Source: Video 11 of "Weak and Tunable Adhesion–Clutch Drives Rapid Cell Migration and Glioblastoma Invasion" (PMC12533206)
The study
The authors ask how cells transmit the force of flowing actin filaments to their surroundings when they migrate, in mouse dendritic cells and human glioblastoma cells. They focus on shootin1b, a candidate linker between actin filaments and the cell adhesion molecule L1.

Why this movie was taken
It compares single cells moving in a 3D gel (50% Matrigel). Glioblastoma cells are patient-derived (KNBTG-8); astrocytes are primary normal human cells. Images are grey phase contrast, with no fluorescent marker in the frames seen. Two cells are shown side by side, in pairs. The opening pair is labelled human astrocyte (left) and glioblastoma cell (right); the closing pair is glioblastoma cells with control EGFP (left) and EGFP-shootin1-DN (right), a dominant-negative that disrupts shootin1-L1 binding. The legend also lists a control RNAi and shootin1b RNAi pair, presumably between them. Images were taken every 10 min for 8 h per condition. No clock or scale bar is visible in the frames seen.

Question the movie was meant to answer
How do the cells in each pair move and change shape over time, and do the two differ?

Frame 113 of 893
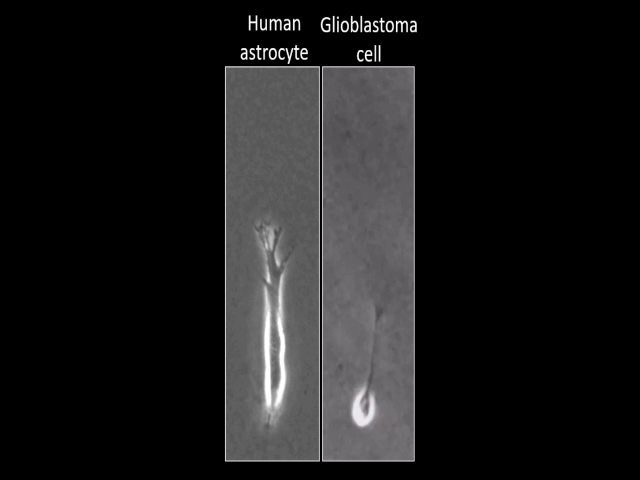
Each cell here has to pull itself through a laminin-rich gel, and the experiment asks how it grips that gel. In migrating cells generally, actin polymerises at the leading edge and flows rearward. That flow yields traction only where a molecular "clutch" couples it to adhesions. In neurons, shootin1 links flowing actin, through cortactin, to L1, which binds laminin outside the cell. The authors ask whether shootin1b does the same in glioblastoma. This opening pair sets the normal baseline against the tumour cell; later pairs weaken the linker.

The two cells begin with different architectures. The astrocyte is stretched into a long, broad spindle, ending at one pole in several splayed branches and at the other in a short, tapered tail. The branches suggest several competing sites of protrusion and attachment. The glioblastoma cell keeps its volume in a compact soma, whose strong phase halo fits a thick, rounded body, and sends out one slender process, several soma lengths long, with a small dark widening at its tip. This resembles the leading process of migrating neurons and of glioma cells in brain tissue, where the process advances first and the soma follows. The tip is probably a growth-cone-like site of traction, but a single frame cannot show movement, actin flow or force.

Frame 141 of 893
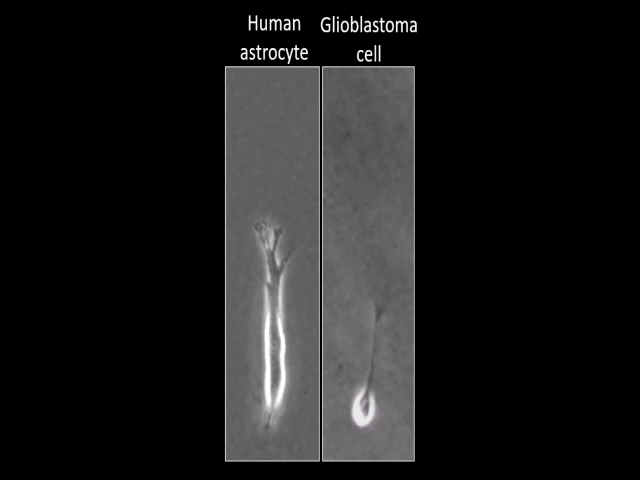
The astrocyte is remodelling its branch tips without moving its body, which fits local actin turnover in protrusions that are testing the gel. At the splayed pole the terminal branches become more knobbed and distinct, and a short side spike lower on the shaft draws back. The long side branch, the spindle-shaped body and the tapered tail hold their places. Tip remodelling alone therefore does not carry this cell forward. Either the protrusions are not yet transmitting enough traction, or the attached tail and long body resist it; phase contrast cannot separate these.

The glioblastoma cell cannot yet be judged: its panel holds one opening image throughout, so its fixed soma and process are not evidence of a pause. The astrocyte's changes also come only at the very end, after a held opening image, and probably represent about two imaging steps. The interval gives no evidence yet that the two cells differ in migration.

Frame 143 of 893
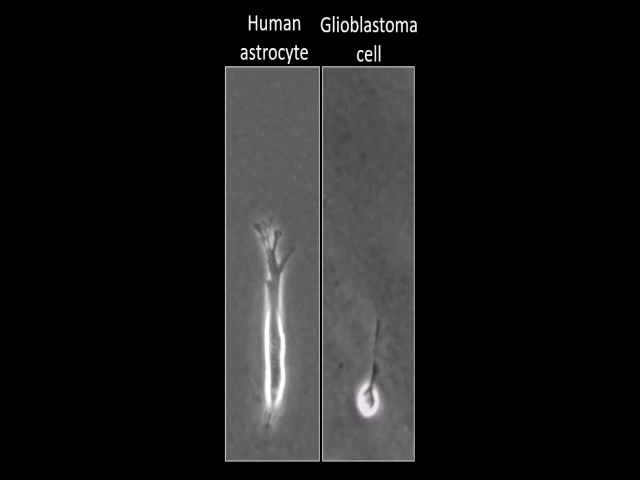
The glioblastoma cell has begun to pull its soma forward along the leading process. The soma moves roughly a quarter of its own length toward the process while a nearby speck in the gel stays put, so this is real displacement rather than drift. The process shortens from both ends: the soma closes in from behind, and the visible tip pulls back and loses its splayed widening, unless its finest end has left focus. The cell is therefore probably contracting against a partly slipping front, with enough grip remaining to draw the body in.

A dark swelling also appears in the process just ahead of the soma. In migrating interneurons, a similar dilation holds the centrosome and Golgi and precedes nuclear movement driven by microtubule motors and myosin II. That may apply here, but phase contrast cannot identify its contents.

The astrocyte only rearranges its terminal branches slightly; its body and tail stay anchored. The first difference between the two is thus in body translocation.

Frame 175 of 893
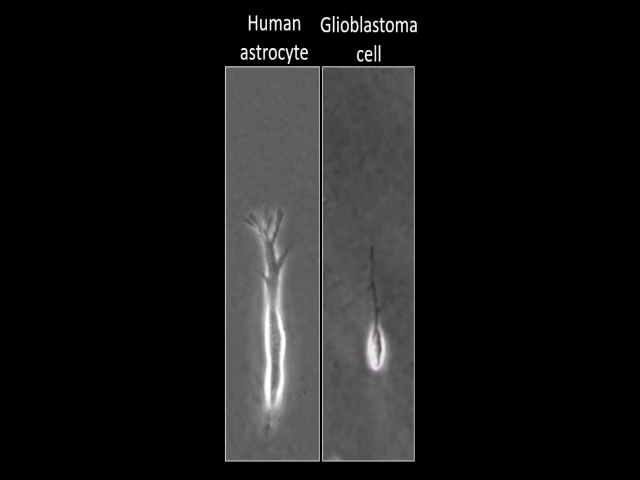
The glioblastoma cell migrates in two steps: it first rebuilds its leading process, then draws the soma up behind it. The process regrows to about twice its previous visible length behind a dark, bulbous tip, while the soma only creeps. The tip then forks and narrows to a single fine strand. A dark knob next appears on the process ahead of the soma, becomes a side spike, and briefly stands beside the process as a dark, triangular patch. This is probably a short-lived side protrusion, though its connection to the process is not clear.

The patch is gone in the next image, just as the soma jumps by about half its length and stretches from rounded to spindle-shaped, while the visible front has drawn back slightly. The soma ends about 1.4 lengths ahead of where it began. This sequence fits a front that grips behind its tip and pulls, although myosin squeezing from behind could contribute. In olfactory interneurons, process extension raises membrane tension and triggers such rear contraction (PMC11790904). The earlier shortening was therefore a brief retraction or focus loss, not lasting slippage, and the earlier dark swelling vanished without a prompt soma jump.

The astrocyte fans out and slightly extends its terminal branches, and its side branch shortens and regrows, yet its body and tail stay put. It has active protrusions, so what it lacks is conversion of protrusion into body movement, perhaps through weaker clutch coupling or stronger rear anchorage.

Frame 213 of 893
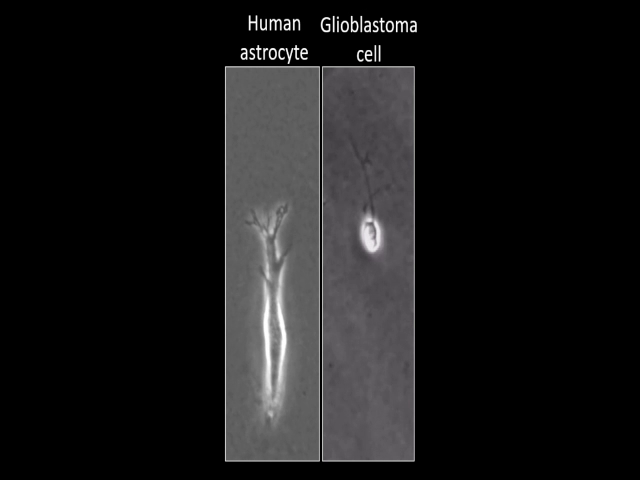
The glioblastoma cell now extends its front and moves its soma together, covering more than three soma lengths while its leading process keeps roughly the same reach. The earlier two-step cycle is therefore not obligatory. The compact, rounded rear follows with no visible trailing process, suggesting little rear anchorage.

The process forks, and both arms lengthen as the soma surges toward the branch point. The soma then slows while two arms remain, and speeds up briefly once one arm dominates and only a short stub is left beside the soma. In migrating interneurons, branches likewise compete to set direction. Here, divided traction may have stalled the soma, though resistance from the gel is also possible. The winning arm then forks again and a new side branch appears, so the cell keeps sampling the matrix.

The astrocyte's side branch collapses to a stub and regrows. Its rear narrows and its tail shortens slightly, perhaps beginning to release, but its body does not advance appreciably.

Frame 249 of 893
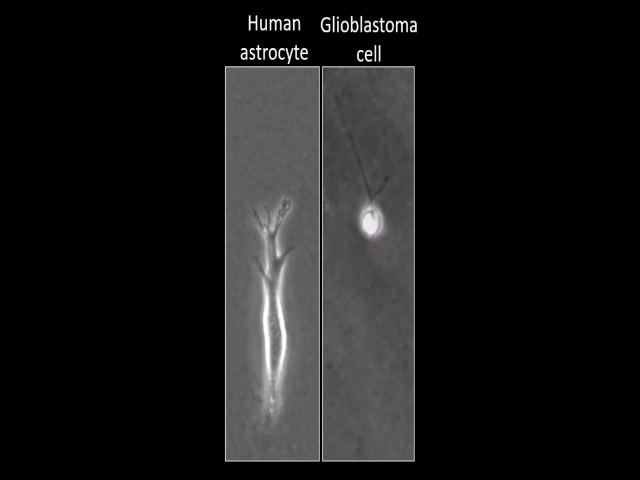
The glioblastoma cell uncouples its front from its body again: its leading process reaches more than a soma length farther while the soma advances less than half its length. Most of that advance comes in the first few images, as the small fork along the process disappears, and the soma then nearly stalls. The branch beside the soma persists, so the soma now sits almost at the branch point. It also shortens, rounds up and turns phase-bright, which fits a thicker, perhaps contracted body, though a focus change could add to this. Possibly the thinning front has not yet built enough traction, or the second branch still divides the pull; a tight gel pore is another explanation. Losing the fork therefore brought at most one small step and no sustained advance, which weakens my earlier link between the two.

The astrocyte lengthens a lateral branch and turns its terminal branches more upright, one ending in a loop. Its rear narrows slightly further, but the tail tip holds and the body stays put. Late in the interval both panels hold their final image, so the stillness is not behaviour.

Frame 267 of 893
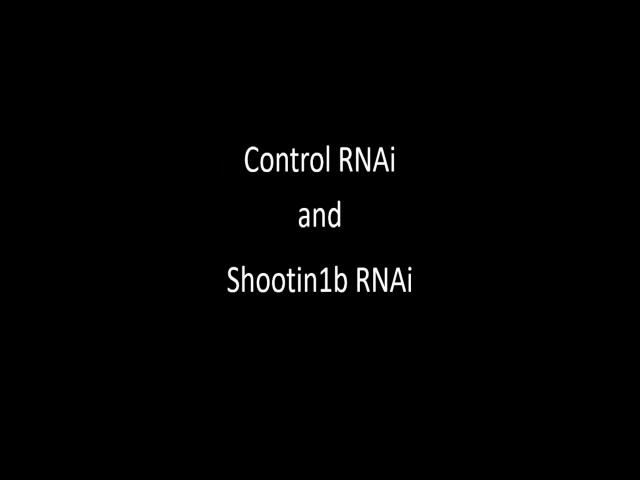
No cell is in view: the movie passes to a title card for control RNAi and shootin1b RNAi, so this interval adds no behaviour. The first comparison therefore ends with a glioblastoma cell that repeatedly carried its soma forward behind a leading process, and an astrocyte that remodelled its branches while its body stayed anchored. The stillness late in that pair fits a held final image, so it should not be read as the glioblastoma cell stalling.

That pair cannot assign the difference to shootin1b, because tumour cells and astrocytes differ in much else. RNAi asks a narrower question, presumably within glioblastoma cells: does lowering shootin1b change migration? If it is a needed clutch component, the depleted cell should convert protrusion into soma advance less well, perhaps also with a shorter or less stable leading process. Near-normal movement would suggest other linkers, such as talin-integrin coupling, or incomplete knockdown.

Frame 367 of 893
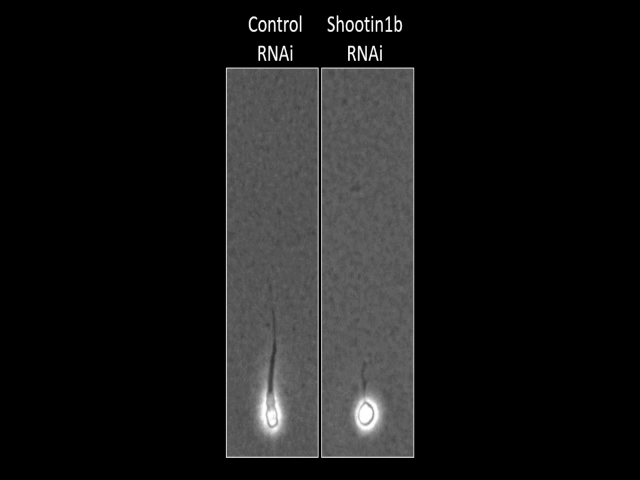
The two glioblastoma cells enter view with different shapes, in line with a front that pulls less well when shootin1b is lowered. The control cell resembles the earlier tumour cell: its leading process is straight, thick at the base and roughly two to three soma lengths long, tapering to a faint tip. Its soma is elongated and narrows smoothly into the process, as expected if the cell is under tension along that axis. The shootin1b RNAi cell has a rounder, very phase-bright soma and a thin, kinked process only about one and a half soma lengths long, joined by a barely visible neck.

Knockdown precedes imaging, so weaker clutch coupling could already have limited process growth and left it slack. However, the cell may simply be between extensions, unhealthy, or have its process out of focus. One cell per condition, with no movement yet seen, cannot decide; the test is whether its soma advances.

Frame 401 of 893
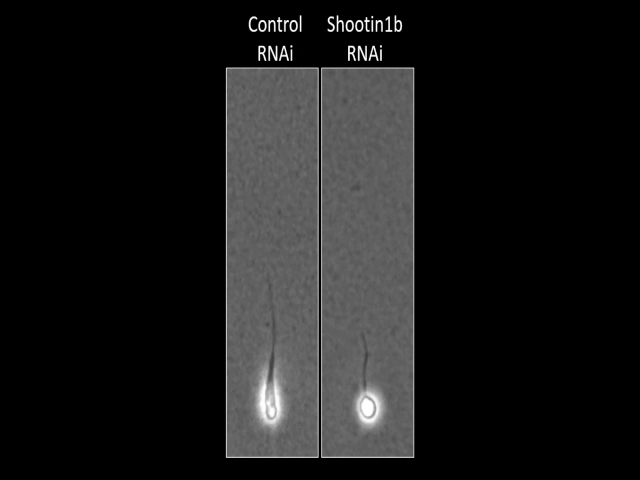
Both glioblastoma cells now advance, so lowering shootin1b has not abolished protrusion or soma movement in this cell. After what is probably a held opening image, all the change comes late. The control soma moves forward by about a quarter of its length, lengthening and narrowing as the thick base of its process thins. This suggests that cell body and cytoplasm are being drawn into the process, while its faint tip gains only a little ground.

The shootin1b RNAi cell extends its process by roughly one soma length, and the kinks largely straighten. Its soma moves by a similar small step, while a speck in the gel stays put, but remains rounded. A straighter process suggests it can bear some tension, through residual shootin1b or other linkers, though growth alone could also straighten it. This weakens my earlier reading of the short, slack process as a knockdown defect: the cell may have been between extensions. The test is now whether its advance is sustained.

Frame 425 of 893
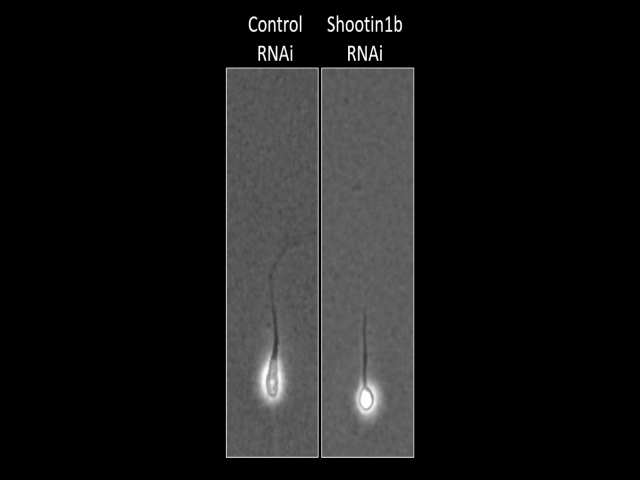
The control glioblastoma cell is now carrying its soma forward faster than the shootin1b RNAi cell, although both advance. The control soma glides about 60% of its length at a fairly even pace, without rounding up. Its leading process hardly gains ground until late, when a fine strand abruptly appears beyond a bend and reaches the edge of the view. That could be rapid extension along a new path through the gel, or an existing strand coming into focus.

The RNAi soma starts late and covers less than half the control's distance. Its process straightens and lengthens by nearly one soma length, and the soma becomes egg-shaped, tapering into it, which fits tension along that axis. A dark swelling appears briefly midway along the process, probably cytoplasm or organelles in transit, but no soma surge follows.

Protrusion thus outpaces body advance in the RNAi cell, consistent with weaker coupling of actin flow to L1, though a normal extension phase would look similar.

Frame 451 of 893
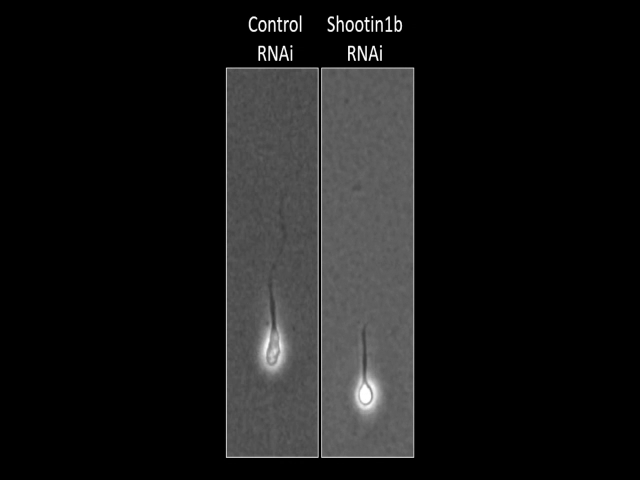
The control cell keeps converting its front's grip into body movement, while the shootin1b RNAi cell loses part of its process and gains little ground. The control soma advances about 80% of its length, with one brief hesitation. Ahead of it, the leading process forks early: the side-going arm disappears while a forward arm persists, adds a hooked tip and then extends further. The strand that reached the edge of the view was therefore a transient branch, not a lasting new route. The soma moves even as the front reselects its direction, so enough attachment probably remains along the main process.

The RNAi process holds its length at first, then shortens by roughly half a soma length and thickens, with a small bend at its tip. Thickening favours true retraction over focus loss. Its soma advances only about a fifth of its length, so contraction probably pulled the tip back more than the body forward, as expected with weak coupling. However, the untreated tumour cell also retracted briefly before recovering, so recovery is the test.

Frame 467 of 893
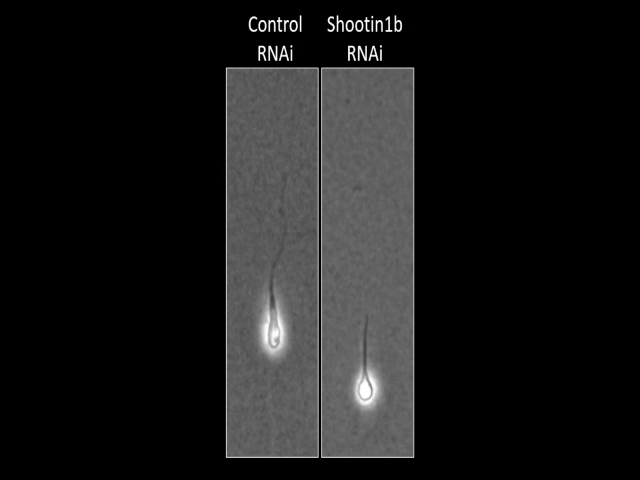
The shootin1b RNAi cell passes the recovery test for its front but still converts little of it into body movement. Its process regrows by about half a soma length, mostly in one early step, regaining roughly what it had lost. The tip then bends sideways and straightens again, probably probing the gel, with no lasting gain. The soma advances about a fifth of its length, then stalls while still tapering into the process. The earlier retraction was therefore transient and, by itself, weak evidence for a coupling defect; the more telling pattern is repeated protrusion with small body steps.

The control soma moves about half its length, in uneven steps, roughly four times the RNAi cell's distance. The bend in its leading process stays nearly fixed as the soma closes on it and its front pushes into the thick process base. A process holding its place in the gel while the body slides along it suggests good anchorage, although rear contraction could help. Residual shootin1b or other linkers may account for the RNAi cell's slow progress.

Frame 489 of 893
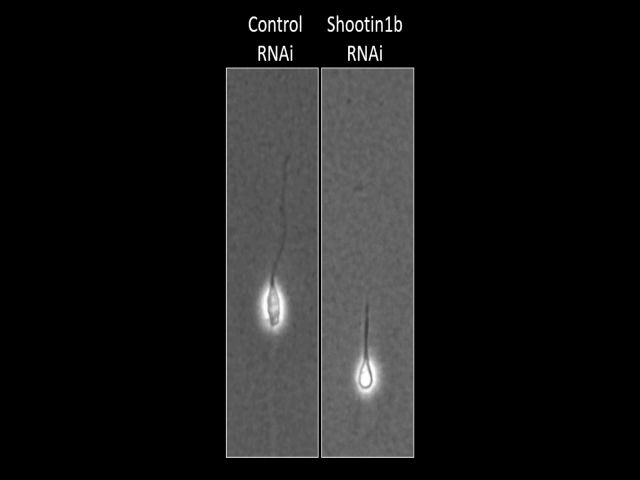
The shootin1b RNAi cell now makes its largest soma step of the pair so far, so its residual grip can move the body when its front holds. The process first retracts by about half a soma length without pulling the soma forward, as a slipping front would. It regrows past its earlier reach, and only then does the nearly stalled soma resume. In all, the soma advances about half its length and tapers into a pear shape, suggesting forward tension. This weakens my pattern of protrusion with little body movement; residual shootin1b or other linkers could carry the load.

The control cell still travels nearly twice as far. Its soma advances in steps by about half its length, its tip gains similar ground, and the process bend stays put, supporting good anchorage. The soma develops a waist and a small rear lobe that shrinks as the body moves ahead. Its contents are probably squeezing forward, by myosin contraction at the rear or passage through a tight pore, so front traction may not be the only force.

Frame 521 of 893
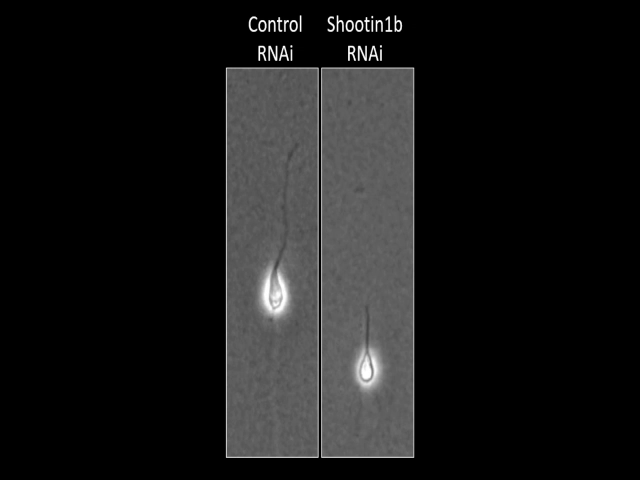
The control cell finishes pulling in its rear while its front keeps extending. Its soma moves forward by about a third of its length as the small rear lobe is absorbed, leaving a smooth teardrop that supports rear contraction or release from a tight pore. Its leading process turns sideways at the tip and gains ground, with little sign of being pulled back.

The shootin1b RNAi cell advances its soma about a quarter of its length, in two small steps. With each step its tip drops back by about a fifth of a soma length, and it regrows in between, so the process ends no farther forward. It therefore shortens from both ends at each step, as expected if contraction works against a partly slipping front; this weakens my earlier link between soma steps and a holding tip.

Both cells then freeze together, probably a held final image. Over the pair, the control soma travelled about two and a half times as far, fitting weakened clutch coupling, but residual movement persists and one cell per condition cannot establish the effect.

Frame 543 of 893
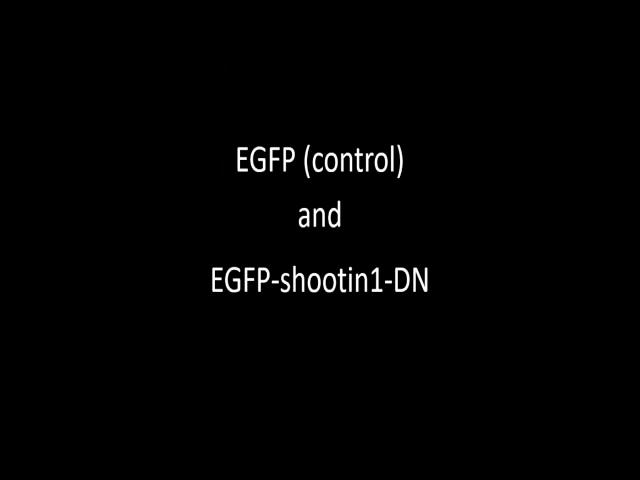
No cell is in view: the movie passes to the title card for the EGFP and EGFP-shootin1-DN pair, so this interval adds no behaviour. The card following directly supports reading the joint freeze of the RNAi pair as a held final image rather than two cells stalling together.

The coming pair asks a sharper question. RNAi lowers the whole shootin1b protein, so the shorter travel of that cell could reflect loss of any of its functions. The dominant-negative instead targets one contact, between shootin1 and L1, and should leave the cell's own shootin1b present but poorly connected to the gel. If that contact carries traction, the DN cell should still protrude, because actin can polymerise, but advance its soma less than the EGFP cell. Similar slowing by both methods would make an RNAi off-target effect less likely, although an overexpressed fragment could also tie up other partners. Near-normal movement would point to other linkers or incomplete inhibition.

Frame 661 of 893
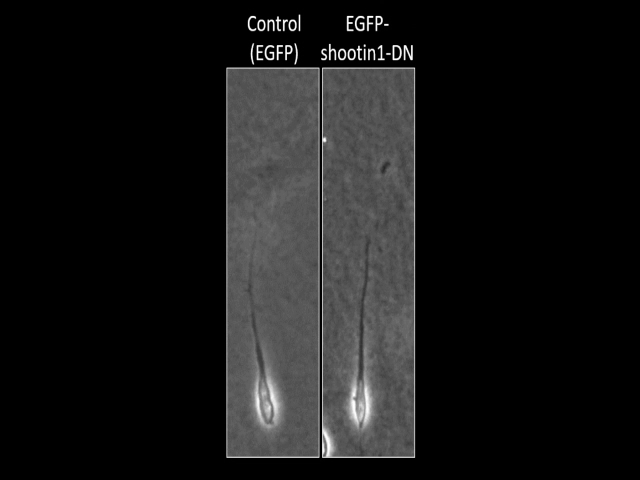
Both glioblastoma cells enter view with a similar polarised shape, so disrupting shootin1-L1 binding has not prevented this DN cell from building a leading process. Each has a narrow, phase-bright soma tapering into a nearly straight process about three soma lengths long; the control's reaches slightly farther before its tip fades. The short, kinked process of the RNAi cell at its start is therefore not repeated here, which further weakens that shape as a sign of lost coupling. Actin and microtubule assembly could extend a process with little L1 grip, or other linkers may supply it.

The control process is thick at its base and thins forward, while the DN process is more even in width. The DN soma has a small side bump and a faint strand trailing behind, possibly a rear attachment that could resist advance independently of the clutch. No movement is yet shown; the test is whether the DN soma follows its front.

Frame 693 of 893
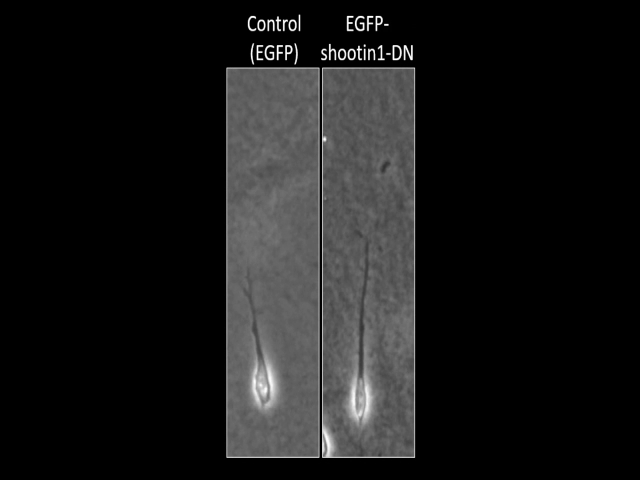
The control glioblastoma cell moves its whole soma forward by about 40% of its length, while the DN cell mostly just tidies up its rear. After an opening that was probably held still, the control soma takes a small step and then a larger one, its front and rear advancing together. Between these steps its leading process loses about a soma length of visible reach, and it then becomes clearly forked. That probably reflects retraction as the front reselects direction, though the fine end may have left focus. Body advance therefore did not need a gaining tip, provided attachments farther back held.

The DN soma's rear draws in by about 15% of its length, but its front barely moves and its side bump disappears. Rear contraction or release could explain this without forward traction, and makes a firm tail anchor less likely. Its process keeps its reach, and a short dark segment appears beside the tip, possibly a partly in-focus branch. Weak L1 coupling would fit, but so would a later start, and the DN panel moves on by only two images here against about four for the control.

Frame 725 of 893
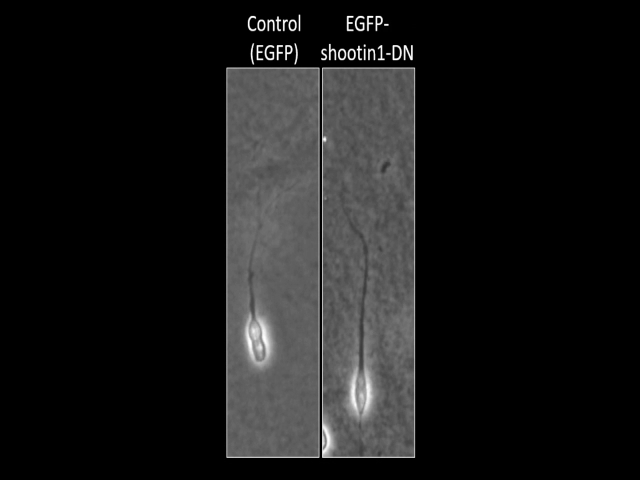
The control glioblastoma cell now gains ground at both ends, while the DN cell extends its front and leaves its body nearly in place. The control's fork resolves to one arm, which regrows quickly past its earlier reach. Its soma advances about one length in steps, and a dark thickening in the process stays put until the soma reaches it, suggesting good anchorage. Midway the advance pauses: a pointed tail extends backward by about half a soma length and the soma slips slightly back with it. The tail then pulls in within a single image, leaving a two-lobed, waisted soma that moves ahead again. A rear attachment that briefly outpulled the front and then let go would fit, with myosin contraction helping the recoil; a tight pore could also form the waist.

The DN process adds about one soma length around a bend, so the dark segment I took for a branch was probably its own turning tip. Its soma moves only about 15% of its length. Weakened actin-L1 coupling would give this, but a thin strand behind the soma is now clearer, so a rear tether remains possible, contrary to my last note. The DN panel also shows about nine new images to the control's fourteen, so it may cover less time.

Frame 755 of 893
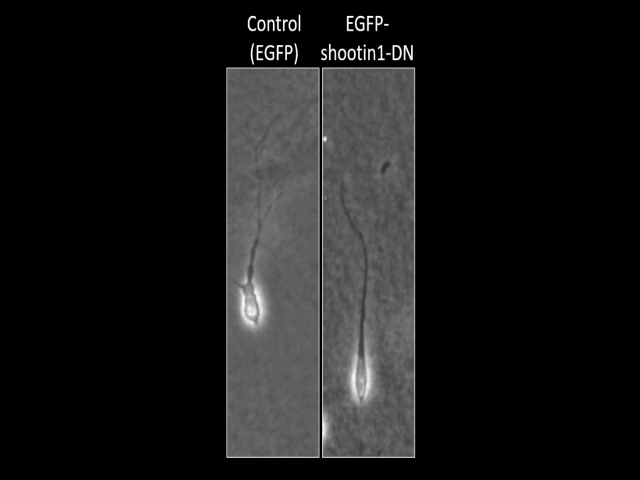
The control glioblastoma cell moves its body in stop-and-go steps, pushing material into a swelling ahead of the soma before the soma follows. In the first step the rear jumps forward by about a third of a soma length within one image, as a narrow neck forms behind a dark dilation in the process. The soma then rounds up, turns very phase-bright and slows, makes a smaller step, and pauses again. Finally it elongates and surges until its front absorbs the dilation, about 85% of a soma length in all. A side spike at the dilation stays put, supporting good anchorage there. In migrating neurons, a swelling of the proximal leading process that receives the centrosome likewise precedes soma translocation (PMC7490296), so this order revives the interneuron comparison I had weakened. Front traction and rear myosin contraction probably cooperate to squeeze the stiff nucleus forward, though a tight pore could cause the neck. The process now has two arms; the side arm reaches far and then shortens, while a forward arm becomes visible well ahead.

The DN soma creeps about 30% of its length while its tip and process bend hold. Its rear strand also fades, so any tether is probably loosening. Its front therefore keeps some grip, through residual L1 coupling or other linkers.

